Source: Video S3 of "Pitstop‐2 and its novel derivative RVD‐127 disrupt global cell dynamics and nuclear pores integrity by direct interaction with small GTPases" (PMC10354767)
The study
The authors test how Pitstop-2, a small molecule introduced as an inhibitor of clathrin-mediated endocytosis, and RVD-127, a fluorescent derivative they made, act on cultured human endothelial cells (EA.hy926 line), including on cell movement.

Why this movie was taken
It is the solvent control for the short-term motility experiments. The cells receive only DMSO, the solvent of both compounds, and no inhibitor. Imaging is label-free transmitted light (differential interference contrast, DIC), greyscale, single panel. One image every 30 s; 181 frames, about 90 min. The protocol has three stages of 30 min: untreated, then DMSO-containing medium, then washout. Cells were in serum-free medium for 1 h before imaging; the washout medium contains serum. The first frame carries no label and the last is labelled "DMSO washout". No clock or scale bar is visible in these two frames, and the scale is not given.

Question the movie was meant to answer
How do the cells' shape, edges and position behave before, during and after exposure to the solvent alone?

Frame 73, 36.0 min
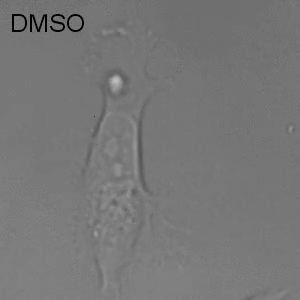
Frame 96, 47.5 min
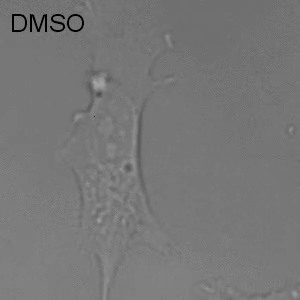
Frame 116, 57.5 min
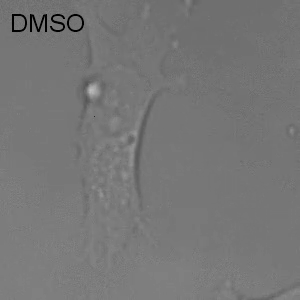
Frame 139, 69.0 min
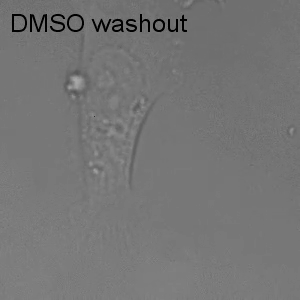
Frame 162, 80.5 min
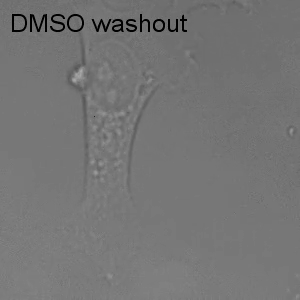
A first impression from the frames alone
The attached body switches from holding its place over the substrate to travelling level with the nucleus. Seen: after landing, the body moves rearward by about a third of a nuclear length from 30 to 36 min. It then nearly holds its place over the substrate to about 54 min while the nucleus advances past it. From about 59 min it turns around, and to 90 min it moves forward by about a third of a nuclear length, staying level with the leading nucleolus. A fixed particle drifts slightly the other way, so stage drift does not explain the forward run. Inference: the body passes through three regimes: coupling to rearward actin flow, stalling, and coupling to the cortex or cell body. The flank may contain a border where retrograde flow gives way to cortex that moves with the nucleus. The reversal falls close to the washout, so serum or uptake are alternatives. The notes mention slight forward motion but not this locking to the nucleus.

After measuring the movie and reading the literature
Debris slides back, stalls, then rides forward
In one crawling blood-vessel cell, a single speck of debris was first carried backward, then kept its front-to-back position while sliding sideways as the nucleus passed it, and finally moved forward beside the nucleus for about twenty minutes.

Tests that would settle the cause are missing: there is no actin label, there is one body on one cell, and the fixed-object control for the texture-flow measurement failed. What follows is a measured path with an untested mechanism.

A crawling endothelial cell in the solvent-control movie picks up a piece of refractile debris at about 30 min and keeps it to the end. The first reader proposed rearward transport, a stall, and travel with the nucleus. I tracked the debris, both nucleoli and a fixed particle.

The rearward run is real. From 30 to 36 min the body moves back 21 px while the nucleus advances 13 px. Faint front-lamella texture moves rearward at about 2.2-2.6 px/min, slower than the body at 3.5 px/min and with weak match scores. This suggests, but does not show, carriage by actin flow.

The stall is only half right. From 36 to 54 min the body makes no net axial progress while the nucleus moves forward 39 px, but it slides 21 px sideways with the left margin of the cell. It is not fixed over the substrate.

The forward run is real, and drift of about 2 px cannot make it. From 60 to 90 min body and leading nucleolus each advance about 22 px. The locking is narrower than claimed. At about 64-84 min the two share steps in speed better than any time-shifted version, but I chose that window after seeing the traces. With windows of 60-84 or 64-90 min the match is not significant, and the detrended correlation over 60-90 min is negative. The body moves on after 84 min while the nucleus stops. Part of the levelling arises because the nucleus slows near 67 min.

Granules about one nuclear length behind have already stopped while body and nucleus still advance, so the body moves with the nuclear region and not with the cell as a whole.

The best reading is a surface-bound particle that reports local surface motion (about 55%). The main rival is that the nucleus bulges the margin and drags the body. Washout at 60 min falls inside the uncertainty of the turn. Uptake is unlikely because the body still projects outside the margin.

None of the four other movies gives a usable repeat. The paper measures only changes in outline. Rearward transport of surface beads is well known; only the later phases remain, as a single case. I found no paper on them, in a search limited to open papers.

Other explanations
1. Geometry without any flow border (about 25%). The body is stuck to or lodged against the margin; the nucleus pushes the margin outward and then drags the body. For: body x follows the margin (r 0.90-0.99); the sideways slide coincides with nucleus arrival. Against: it does not explain the first 21 px rearward run, nor the forward run after 84 min with the nucleus still.
2. Serum or medium exchange at washout causes the turn (about 8%). For: the turn (57.5-64 min) brackets the label at 60 min and the nucleus slows at 67 min. Against: the last rearward slip ends before the label. Cannot be excluded with one movie.
3. Rolling or partial contact with the substrate beside the flank (about 7%). The outline changes and the body becomes sharper late; rotation was not resolved.
4. Uptake and carriage inside the cell (about 3%). Against: at 70-90 min the body still projects beyond the margin, sharp and refractile.
5. Stage drift or focus jump (under 2%). Fixed particle about 2 px against a 22 px forward run.

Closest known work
NEAREST: PMC5299216 (opened in part): beads on 3T3 lamellipodia move toward the nucleus at the same speed as actin. Same: rearward transport of a surface-bound object. Left as new: only the later stall with sideways slide and the forward run beside the nucleus, in one cell; differs also in using 1 µm coated beads in an optical trap.
PMC2535565 (opened in part): fast lamellipodial and slow lamellar actin flow zones with a border that advances with adhesions. Same: slower flow toward the cell body. Differs: no surface particle.
PMC8043254 (opened in part): dorsal actin cables and retrograde flow coupled to the nucleus. Differs: the nucleus moves rearward.
PMC12849310 (opened in part): beads on detached Dictyostelium do not follow cortical flow, and it cites beads on migrating adherent cells as stationary relative to the substratum. Same: a stall over the substrate. It speaks against taking every surface particle as a flow marker.
PMC9614430 (opened in part): its reference list includes Abercrombie, Heaysman and Pegrum 1970 on particles on the dorsal surface of the leading lamella; by title the classical precedent, not read.
PMC3770602 (search abstract only): marked surface patches on a crawling amoeba stay in the cell's frame.

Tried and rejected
The first automatic body tracker jumped onto the text label; replaced by a guided centroid tracker checked on overlays. Template tracking of the fixed particle scored about 0.2 and was replaced by a centroid. Detrended y correlation at 60-90 min was -0.37 and the 64-90 min velocity test was not significant, so locking through 90 min was dropped. X correlation of body and nucleus (0.86-0.92) is shared sway of the cell and was not used as proof of coupling. Lamella kymographs were too faint to show flow by eye. The fixed-particle control for the texture-flow measurement failed with an index error and was not rerun. The Pitstop-2 body could not be tracked after 75 min.

